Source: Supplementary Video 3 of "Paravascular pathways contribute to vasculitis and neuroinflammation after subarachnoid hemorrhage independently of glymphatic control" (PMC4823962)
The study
The authors model SAH in anaesthetised mice, mostly by injecting fresh arterial blood into the cisterna magna, and image the living cortex by two-photon microscopy through a thinned-skull window. They study where the blood goes and how brain vessels and tissue respond.

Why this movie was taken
The match is unsure. The text cites Video 3 for pial arterioles with labelled blood outside them, but this one-channel view of small vessels better fits the movie cited for the cortical capillary network after SAH. If so, green is a fluorescent dye filling the blood plasma; unlabelled blood cells would appear dark. The dye is probably FITC-dextran, and the mouse probably wild-type C57BL/6 about 6 h after SAH; neither is confirmed. Single panel, 300 frames, no printed clock. The methods give 342 ms between frames for dynamic imaging, not confirmed for this file. Scale bar 75 µm.

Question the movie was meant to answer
How does blood move through small cortical vessels after SAH, and does it differ between vessels or over time?

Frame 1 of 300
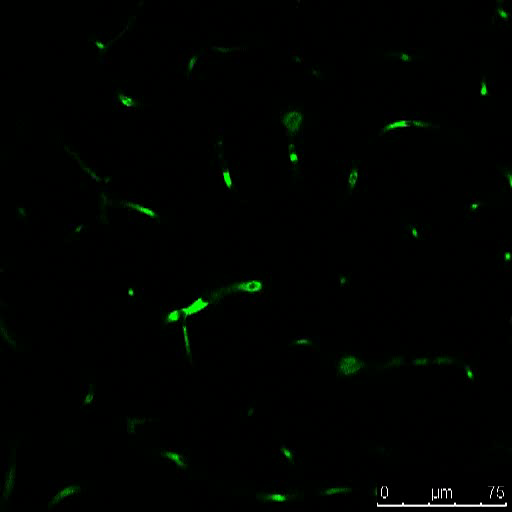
The cortical microcirculation is seen here in a thin optical slice, so its branching capillaries appear as isolated dots and short segments where they cross the focal plane. Plasma, probably carrying FITC-dextran, gives the signal, and blood cells exclude the dye. Normally, penetrating arterioles feed this mesh, and red cells squeeze through in single file with plasma between them, delivering oxygen before venules collect the blood. Flow varies from one capillary to the next even in healthy cortex. After SAH, arteriolar constriction, microthrombi or leukocytes lodged in capillaries could slow or block some paths, and the recording can test this by following the dark cell shadows over time.

At this moment most capillary segments, only about 3–5 µm wide, contain plasma. Dark gaps break one row of plasma into short packets, as expected for a file of blood cells, and in a few vessels plasma rings a dark core, probably a single cell. At the central branch point the plasma is bright and unbroken, so that stretch holds few cells, perhaps because flow there is slow or cells are held up nearby. Two dimmer, rounder profiles about 10 µm across are probably penetrating arterioles or ascending venules. The tissue between vessels is dark, so no gross dye leakage is evident. A single frame cannot separate moving from stalled blood.

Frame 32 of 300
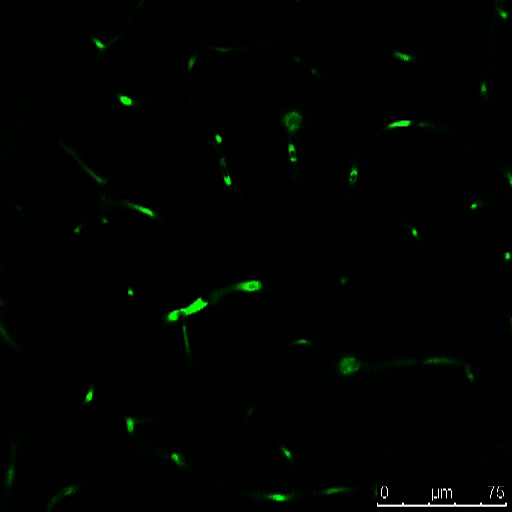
Blood is passing through much of this capillary bed, but not evenly. In the capillary left of the upper round vessel, plasma shifts from one packet to a broken row of cells and gaps, then to two separated packets. The segment below that vessel and the arched capillary to its right also rearrange repeatedly, as expected when successive red cells pass. The sampling is too sparse to follow single cells or read flow direction.

The central branch point behaves differently: its plasma keeps the same bright, notched outline throughout, about 10 s if the stated frame rate applies. This strengthens the case for a stall, probably plasma trapped between lodged cells or a small clot, although cell-free plasma flowing steadily would look the same. The dark core at its far end changes shape but stays in place, so it could be a held cell or successive cells. The two rounder vessels stay dim and mottled, perhaps because many fast cells dilute the plasma signal. No dye leakage appears.

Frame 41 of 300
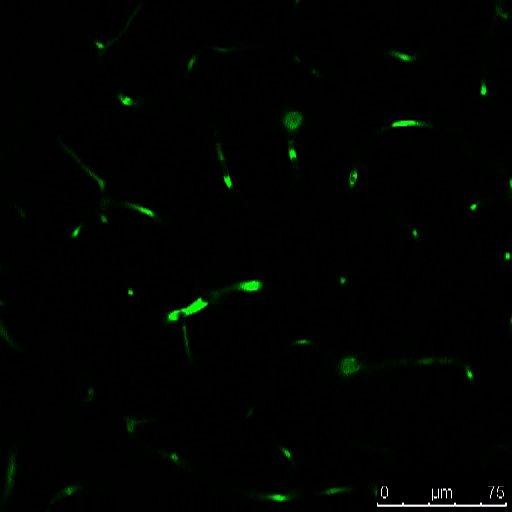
Red cells keep passing through most of these capillaries, and the movement now separates transient cell shadows from lasting ones. In the small oval capillary profile right of the upper round vessel, plasma surrounds a dark core in most frames, fills the lumen briefly at frame 39, and rings a core again by frame 41. That core is therefore probably a succession of cells rather than one lodged cell. The arched capillary likewise alternates between unbroken plasma and plasma broken by cell-sized gaps from one frame to the next.

At the far end of the central vessel, plasma has replaced the dark core, so whatever cell was there is no longer held in view. It probably moved on or slipped out of the focal plane, which argues against a fixed plug at that end. The branch point itself still has the same outline after about 3 s more, if the stated rate applies. A local stall there remains possible, but so does steady, cell-poor plasma flow.

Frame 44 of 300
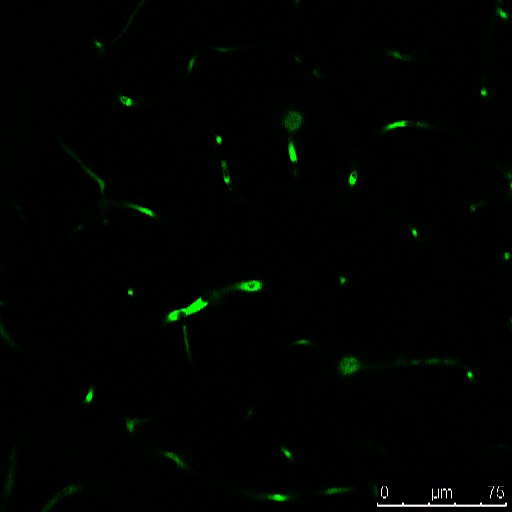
Blood cells are again turning over quickly in the active capillaries, within about 1 s if the stated rate applies. In the segment below the upper round vessel, a short plasma packet gives way to two packets flanking a dark cell, then to one long cell-free stretch. The arched capillary alternates between filled and gapped. Such uneven spacing is expected when cells enter capillaries in clusters.

At the far end of the central vessel, plasma fills the lumen at first, then surrounds a dark core that is still there at frame 44. Either a new cell has arrived or the earlier one has shifted back into the focal plane, so some movement continues there, perhaps slowly. The branch point and its thin side branch remain unchanged, which fits local stagnation but still does not exclude steady, cell-poor flow.

Two small profiles left of centre dim while one lower down brightens and stays bright, probably reflecting cell-rich and plasma-rich stretches rather than lasting loss or recovery of flow.

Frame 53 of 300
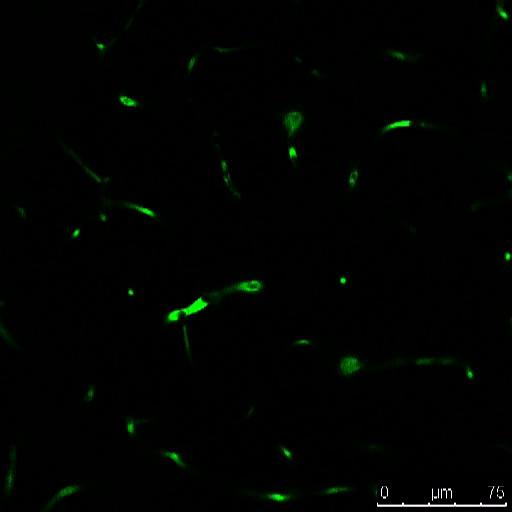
Red cells continue to pass unevenly through this network, but at least one path stops changing. A small profile at the right-hand edge of the network, beyond the arched capillary, had flickered with passing cells; its plasma fades over frames 43–47, then it stays dark and nearly constant to 53, as if cells were parked in the lumen. By contrast, the small cross-section right of the central vessel begins to flicker at about 48, so cells have started moving through it, and a plasma pocket that sat at the left-hand fork clears at 48.

The arched capillary breaks into gaps at frame 45, holds nearly unbroken plasma in the views from 47 to 51, then shows a gap again by 53. The cross-section to its lower right nearly empties and refills more than once, as expected when cells fill the lumen.

At the central vessel's far end, plasma replaces the dark core by frame 45, then a core returns, largest at 53. Such quick exchange makes slow movement less likely than I suggested, although one cell shifting in and out of focus remains possible. The adjoining branch point still shows no cell shadows. Plasma skimming, in which cells favour another branch, could explain this as well as stagnation.

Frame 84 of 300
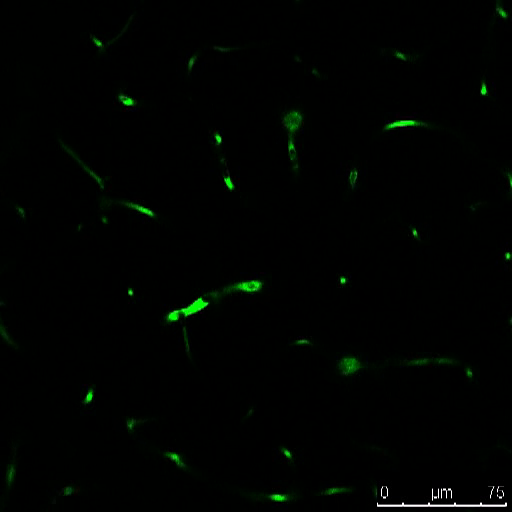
Blood in the arched capillary has abruptly stopped. Cell-sized gaps crossed it up to frame 55; from 56 one plasma packet stays parked there and successive frames are almost identical. The dark cell-like edge at one end of the packet creeps only about 4 µm outward by 84, under 0.5 µm/s if the stated rate applies. A cell edge carried by flowing plasma would cross the segment within one frame interval, so a stall fits better than fast, cell-free flow. The vessel it appears to curve into at the edge of view goes still at the same time, and the small profile beyond that stays dark, so the whole path is probably arrested. A cell lodged out of view or a local loss of driving pressure could do this; the cause is not visible.

The stall is local. The capillary left of the upper round vessel and the segment below that vessel keep rearranging, and the oval profile fills with plasma at 69. The cross-section lower right of the arched capillary keeps flickering. A small profile below the left-hand fork, with steady plasma from about 49 to 83, empties at 84 and so has restarted after about 12 s.

The central vessel's far end keeps its dark core, which varies in size. The branch point is still unchanged after about 29 s, so a stall there remains likely but unproven. No dye leaks.

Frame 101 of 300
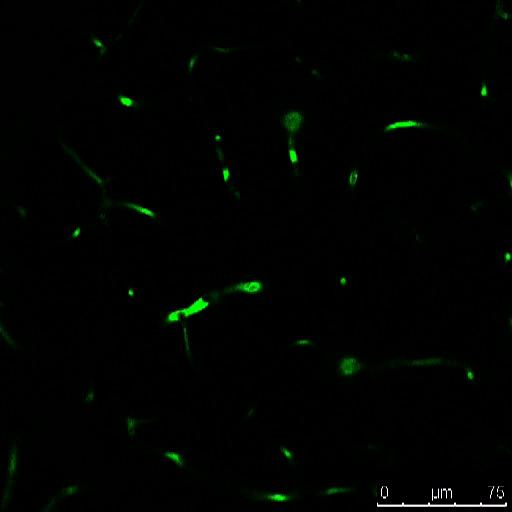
The arched capillary remains stalled while red cells pass through most of this bed. Its parked plasma does not change from view to view, now for about 15 s if the stated rate applies, and the edge of the neighbouring cell has almost stopped creeping. With no red cells arriving, oxygen delivery from this segment would be expected to fall; in other work, stalls in mouse cortical capillaries rapidly lowered oxygen inside the vessel [PMC12340613].

Flow elsewhere stays brisk. In the capillary left of the upper round vessel, separated plasma packets give way to one long packet at frame 90, then to a faint, broken row at 98 as more cells fill the lumen, and a packet returns by 101. The cross-section lower right of the arched capillary alternates between full and nearly empty within single frame intervals around 95 to 101, as expected for passing cells. An upper-left profile alternates between a dark core and full plasma.

The dim limb joining the central vessel's far end had looked almost static since about frame 25; from 96 it flickers with cell-sized shadows, so cells have started moving through it. The central branch point stays essentially unchanged, so the flow reaching the far end probably leaves by another path.

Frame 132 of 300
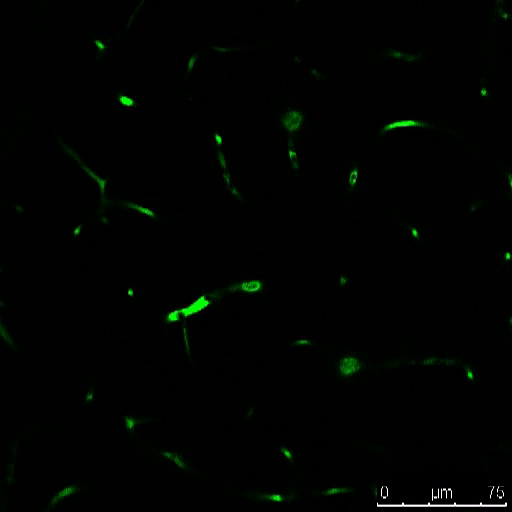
Red cells keep passing through most of this bed, and the central vessel's far end now looks more clearly perfused. Its dark core shrinks by frame 117, gives way to plasma at 122, and is back at 127 and 132. Successive cells inside a plasma sleeve explain this better than the single lingering cell I allowed for earlier, although small focal shifts could contribute. The bright stretch by the branch point does not share this traffic. Its concave end has crept only about 1–2 µm in 45 s, if the stated rate applies, most of it since frame 100. A sharp, cell-shaped boundary moving that slowly favours near-arrested blood over steady plasma skimming, and suggests that the flow at the far end leaves by a side path.

Nearby capillaries keep exchanging plasma packets and cell-filled stretches, and the upper-left profile alternates between a dark core and full plasma. The cross-section lower right of the arched capillary is full at 106, dims at 117 and is full again afterwards, a brief flicker from passing cells. The arched capillary itself stays stalled, its parked plasma unchanged for about 26 s.

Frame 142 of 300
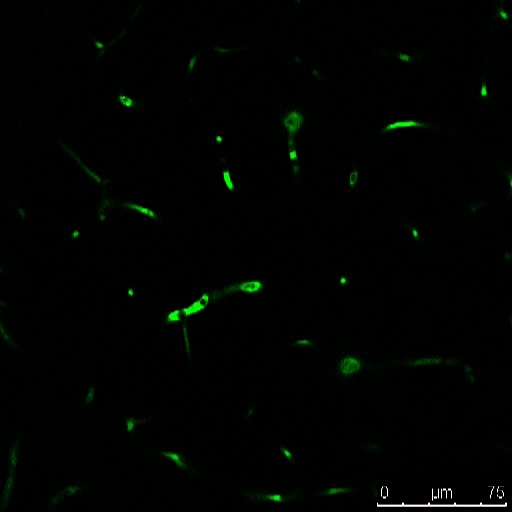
The central stretch has moved abruptly for the first time: a blood cell has pushed from its far boundary into plasma that had shown no cell shadows. A small dark notch at the end facing the far segment at frame 139 becomes a rounded core, rimmed by plasma, at 140 and 142. The cell edge advances about 3–4 µm toward the side branch in roughly 1 s, if the stated rate applies, reversing the slow outward creep of the preceding frames. Even so, this is hundreds of times slower than typical capillary flow, so the cell is being nudged, perhaps by a small pressure change, rather than carried through. A red cell fits the size, but a small leukocyte is possible.

The clear shadow weakens the idea that bright plasma hides passing cells here, and the displacement shows that this stretch is not rigidly sealed. The lasting notch near the side branch now looks like a rounded dark core, so a cell may be lodged there. The arched capillary stays stalled, now for about 29 s, while most other paths keep flickering with cell traffic.

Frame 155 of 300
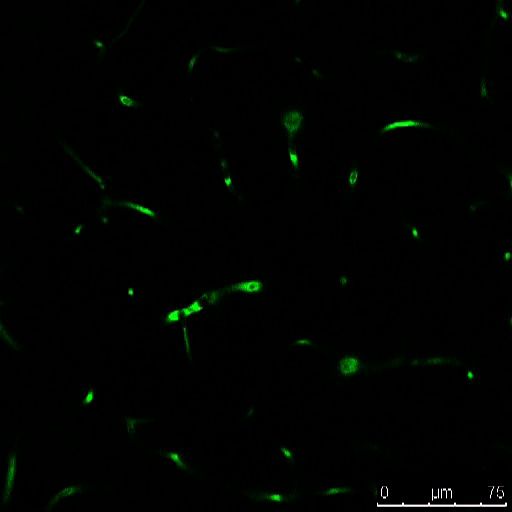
The blood cell that entered the central stretch is pushed further toward the side branch, then the motion reverses. By frame 146 the plasma–cell boundary has moved about 6 µm inward since 139, roughly 2–3 µm/s if the stated rate applies, and a larger dark area lies where bright plasma had been. The remaining plasma is squeezed into a shorter, notched bow-tie by 149. From 146 to 155 the boundary then withdraws by between 1 and 2 µm. Such a brief push and slow return fits blood shifting back and forth in a nearly closed segment better than steady transit or progressive plugging. Rounded red cells could deform the plasma this way; leukocytes or a small platelet aggregate cannot be excluded without a cell label. The dark notch near the side branch persists, supporting a lodged cell there.

Elsewhere flow stays brisk. The capillary left of the upper round vessel almost fills with cells at 149, regains plasma packets by 151 and thins again at 155. The arched capillary is still stalled, now for about 34 s, with its plasma unchanged. The arrest is therefore confined to individual paths, and no dye leaks.

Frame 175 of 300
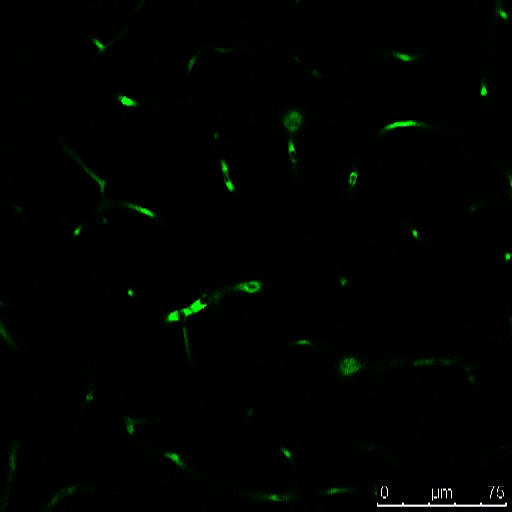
The central stretch is still rearranging slowly, and its congestion has not progressed to a complete block. The cell boundary keeps withdrawing from the side branch at about 0.3 µm/s, if the stated rate applies, so the plasma between them fills out gradually into a longer, smoother packet by frame 175. The cells that pinched it have probably shifted back or deformed. The faintly rimmed core beyond this packet and the notch near the side branch both persist for about 7 s. That fits near-arrested blood around retained cells, which could be red cells or leukocytes; a small aggregate also remains possible.

By contrast, the capillary left of the upper round vessel goes from sparse spots to one long packet at 162, separated spots at 165, and two packets flanking a dark gap from 168, as expected for passing cells. The arched capillary stays stalled with the same plasma parked in it, now for about 41 s, so neighbouring paths differ between brisk flow and arrest.

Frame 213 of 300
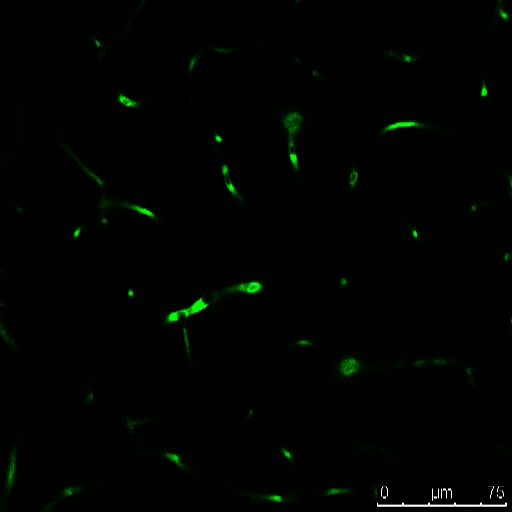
The central stretch remains nearly stationary while neighbouring capillaries keep exchanging blood cells. Its plasma packet lengthens by only about 1.5 µm in 13 s, if the stated rate applies, as the cell boundary finishes drifting back. The dark notch by the side branch also stays, now looking rounder, and the packet's far end remains indented as if against a cell, although that core's faint outer rim has faded. Retained red cells or leukocytes fit this best, but a trickle of plasma could still slip past them. At the vessel's far end, the core shrinks by frame 188 and enlarges again by 194, so some cell movement continues there.

Another path now pauses. The small capillary above the upper-left profile, which had flickered with passing cells, goes still at about 194; its plasma only fades slowly through 213. The arched capillary remains stalled, now for about 54 s.

The capillary left of the upper round vessel still flows: it passes from sparse spots at 200 to one packet at 207 and two flanking a dark cell at 213. The spot just above it, mostly dark between about 168 and 185, blinks on and off again as cells cross.

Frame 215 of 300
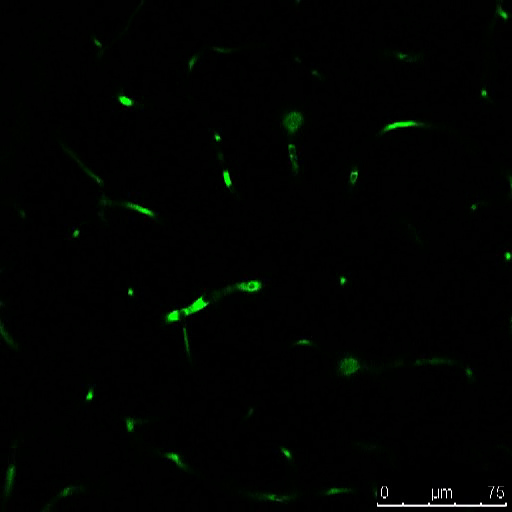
Blood cells in the active capillaries are exchanged between consecutive views, while the central stretch holds almost still. The capillary left of the upper round vessel changes from two plasma packets around a dark cell to a single packet. The segment below that vessel goes to two packets at frame 214, then to thin plasma outlining several dark cells by 215. The upper-left profile loses its dark core and stays filled, and a small cross-section below the arched capillary almost empties at 215.

In awake mouse cortex, capillary red cells average about 0.7 mm/s, with a wide range [PMC6636997]. At that speed, they would cross these short segments between views, so each view probably samples new cells.

The central packet's edges barely shift over about 0.7 s, if the stated rate applies. Its concave far end still looks moulded against a rounded cell, which fits near-stationary cells, although plasma may slip past. At the vessel's far end, the dark core becomes rounder, from a new or reoriented cell. The arched capillary remains stalled, its plasma identical in all three views.

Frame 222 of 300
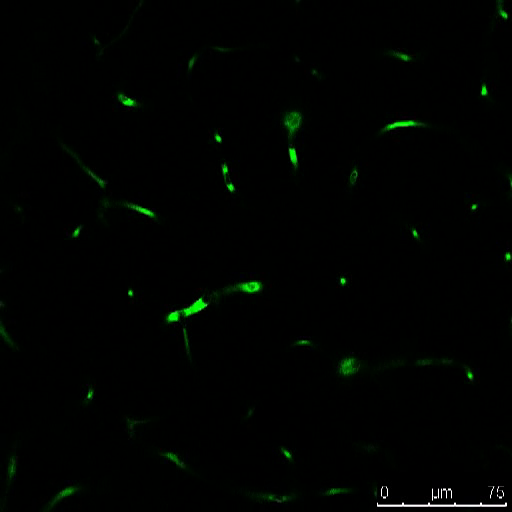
Blood cells keep streaming through the active capillaries, while the central stretch holds its retained cells for roughly another 2.4 s, if the stated rate applies. The capillary left of the upper round vessel breaks from one plasma packet into spots and beads, regains a long packet at frame 221, and has two packets flanking a dark cell at 222. The cross-section below the arched capillary regains plasma by 216 and keeps it in these views, so its emptying was brief again.

At the three-way junction of the left-hand capillaries, plasma lights the fork at 217 and fades by 220. A cell-poor stretch probably crossed the fork, although a slight focal shift could do the same.

The central packet keeps its length and concave end, still consistent with cells lodged or barely moving beside it. At the vessel's far end, the ringed core changes shape without leaving, so these views cannot separate a lingering cell from successive ones. The arched capillary stays stalled, now for about 57 s. In the small profile beyond it, dark since about frame 47, plasma is returning gradually and without flicker, which suggests slow creep along the arrested path rather than restored flow. No dye leaks.

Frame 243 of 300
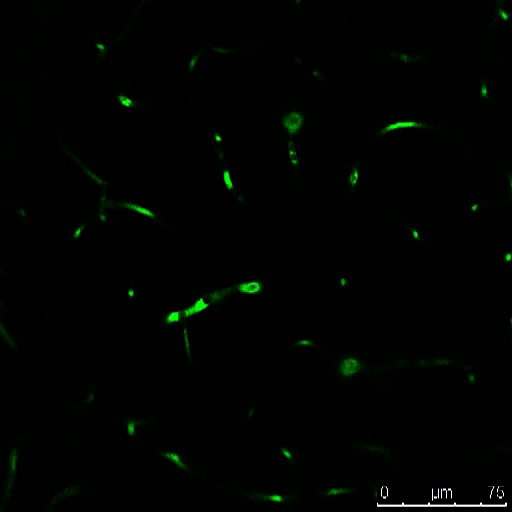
Blood abruptly stops in a second capillary, the one left of the upper round vessel, which had exchanged cells in nearly every frame. It nearly loses its plasma at frame 236 as cells fill it, but at 239 a plasma packet about 9 µm long arrives and stays. Through 243 the same packet moves only about 1 µm, in place of complete turnover between frames. The change takes no more than a frame or two, so a cell jamming out of view or a sudden loss of driving pressure is likelier than gradual slowing. The segment below the round vessel keeps rearranging, so this is local rather than a loss of focus or general perfusion.

Another path does the opposite: the small capillary above the upper-left profile, still since about 194, exchanges cells again from 222–223, a pause of about 10 s if the stated rate applies. The arched capillary stays stalled, now for about 64 s.

The central packet keeps its length and concave far end, but narrows toward the side branch by 243, as if a neighbouring cell were deforming. At the far end the ringed core enlarges and elongates by 239, consistent with a new or reoriented cell. The lowest-left capillary dims and brightens repeatedly as cells pass.

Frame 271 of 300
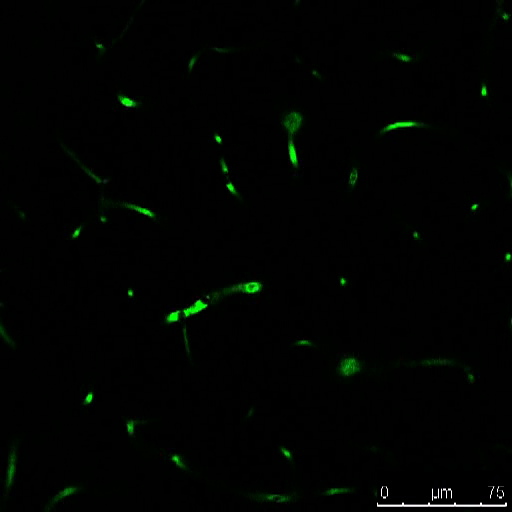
The capillary left of the upper round vessel remains arrested except for slow creep. The packet parked there since frame 239 moves about 6–7 µm away from the upper spot by 271, roughly 0.7 µm/s if the stated rate applies, and a second packet follows it across a persistent cell-sized gap. That order of plasma, cell and plasma is kept throughout, so this is one file of blood inching along and not new packets sampled by chance. Its leading part shortens, probably because it leaves the focal plane or plasma seeps past the cell ahead. A cell lodged downstream or lower driving pressure could cause this. Brief capillary stalls also occur in healthy cortex, where most lasted under 8 s in one continuous imaging study [PMC10495839], so it need not reflect SAH.

Three sites are now still or nearly so: this capillary, the arched one, stalled for about 74 s, and the central stretch. There the packet persists with more scalloped edges, probably from slow cell rearrangement, while the far end fills with plasma at 257 and then shows a core again.

The segment below the round vessel still rearranges quickly, and the lowest-left capillary keeps flickering with passing cells, so the arrest is not network-wide.

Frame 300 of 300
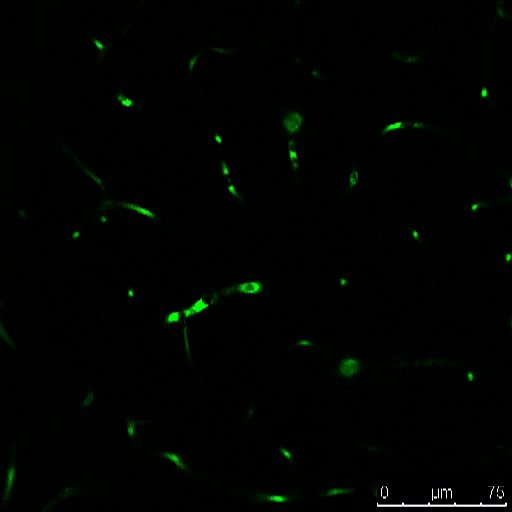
Blood starts to move again in the arched capillary just as the recording ends. Its right limb darkens at frame 299 and a cell-sized gap crosses the parked plasma at 300, the first since frame 55, so the stall lasted about 83 s if the stated rate applies. The limb joining the edge vessel to the small profile beyond it refills with plasma at 299 too, which supports one connected path being released together. An obstruction that gives way, or restored driving pressure, would do this; one or two frames cannot show whether flow lasts.

The capillary left of the upper round vessel stays arrested. Its plasma packets keep the same order, with a cell-sized gap between them, and advance only 1–2 µm in about 10 s. The cause is out of view.

The segment below the round vessel still switches between full plasma and cells separated by thin plasma, so blood keeps moving nearby. The central packet smooths, and a dark core with a faint rim reappears beyond it, consistent with slow cell rearrangement. Flow ends strongly uneven, without visible dye leakage; without a control, this cannot be attributed to SAH.

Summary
Cortical capillaries share blood unequally, and single paths can stop and restart while their neighbours flow. The dye, probably FITC-dextran, marks plasma, so blood cells appear as dark gaps. Over about 102 s (if 342 ms per frame applies), most capillaries exchanged cells between frames, including the segment below the upper round vessel.

Two capillaries stopped abruptly. The arched one flowed until frame 55, then held the same plasma from 56 (about 19 s) to 298; a cell crossed it at 299–300, after about 83 s. The capillary left of the upper round vessel stopped at 239 (about 81 s), crept at about 0.7 µm/s for 10 s, then almost ceased. Shorter pauses of about 10–12 s occurred in at least two other paths.

The central branch stretch was nearly still throughout. At 139–146 (47–50 s) a cell was pushed about 6 µm toward the side branch, then drifted back over about 15 s. The vessel's far end kept exchanging cells. No dye leakage was visible.

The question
The movie answers this partly. Flow clearly differs between neighbouring vessels: around frames 239–298 two capillaries and the central stretch are static or creeping while others change in each frame. It also changes over time within one vessel, switching between brisk flow and arrest within a frame or two, as at 56, 239 and 299. Because neighbours keep flowing at those moments, loss of focus or of general perfusion does not explain the switches.

Sampling is too sparse for speed or direction in fast vessels, and a slow trickle of plasma past parked cells cannot be excluded. Without a sham or pre-SAH recording, and with movie identity and timing unconfirmed, these stalls cannot be attributed to SAH.

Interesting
1. The arched capillary stalls for about 83 s, with a plasma packet parked in it, then starts to move. In healthy mice most stalls lasted under 8 s [PMC10495839], so this one is long, but one field cannot show that SAH lengthens stalls. I am confident of the arrest, unsure of the cause. Its tissue may lose oxygen meanwhile: other work found rapid oxygen drops inside stalled capillaries [PMC12340613]. Repeating this with sham controls and an oxygen probe would test both points.

2. The left capillary goes from full turnover to arrest within a frame or two, then creeps ever more slowly. A cell jamming downstream, with pressure equalising behind it, would look like this; so would a local pressure drop. Fast volumetric imaging could find the blocked point.

3. Dark cores linger beside the central branch, where blood is pushed in and drifts back. They could be red cells, adherent leukocytes or a platelet aggregate. After SAH in mice, leukocyte plugging of capillaries has been seen but was infrequent [PMC8395146]. Labelled Ly6G and platelets, with pericyte reporters to check for local constriction, would distinguish these, and neutrophil or platelet depletion could test causation.

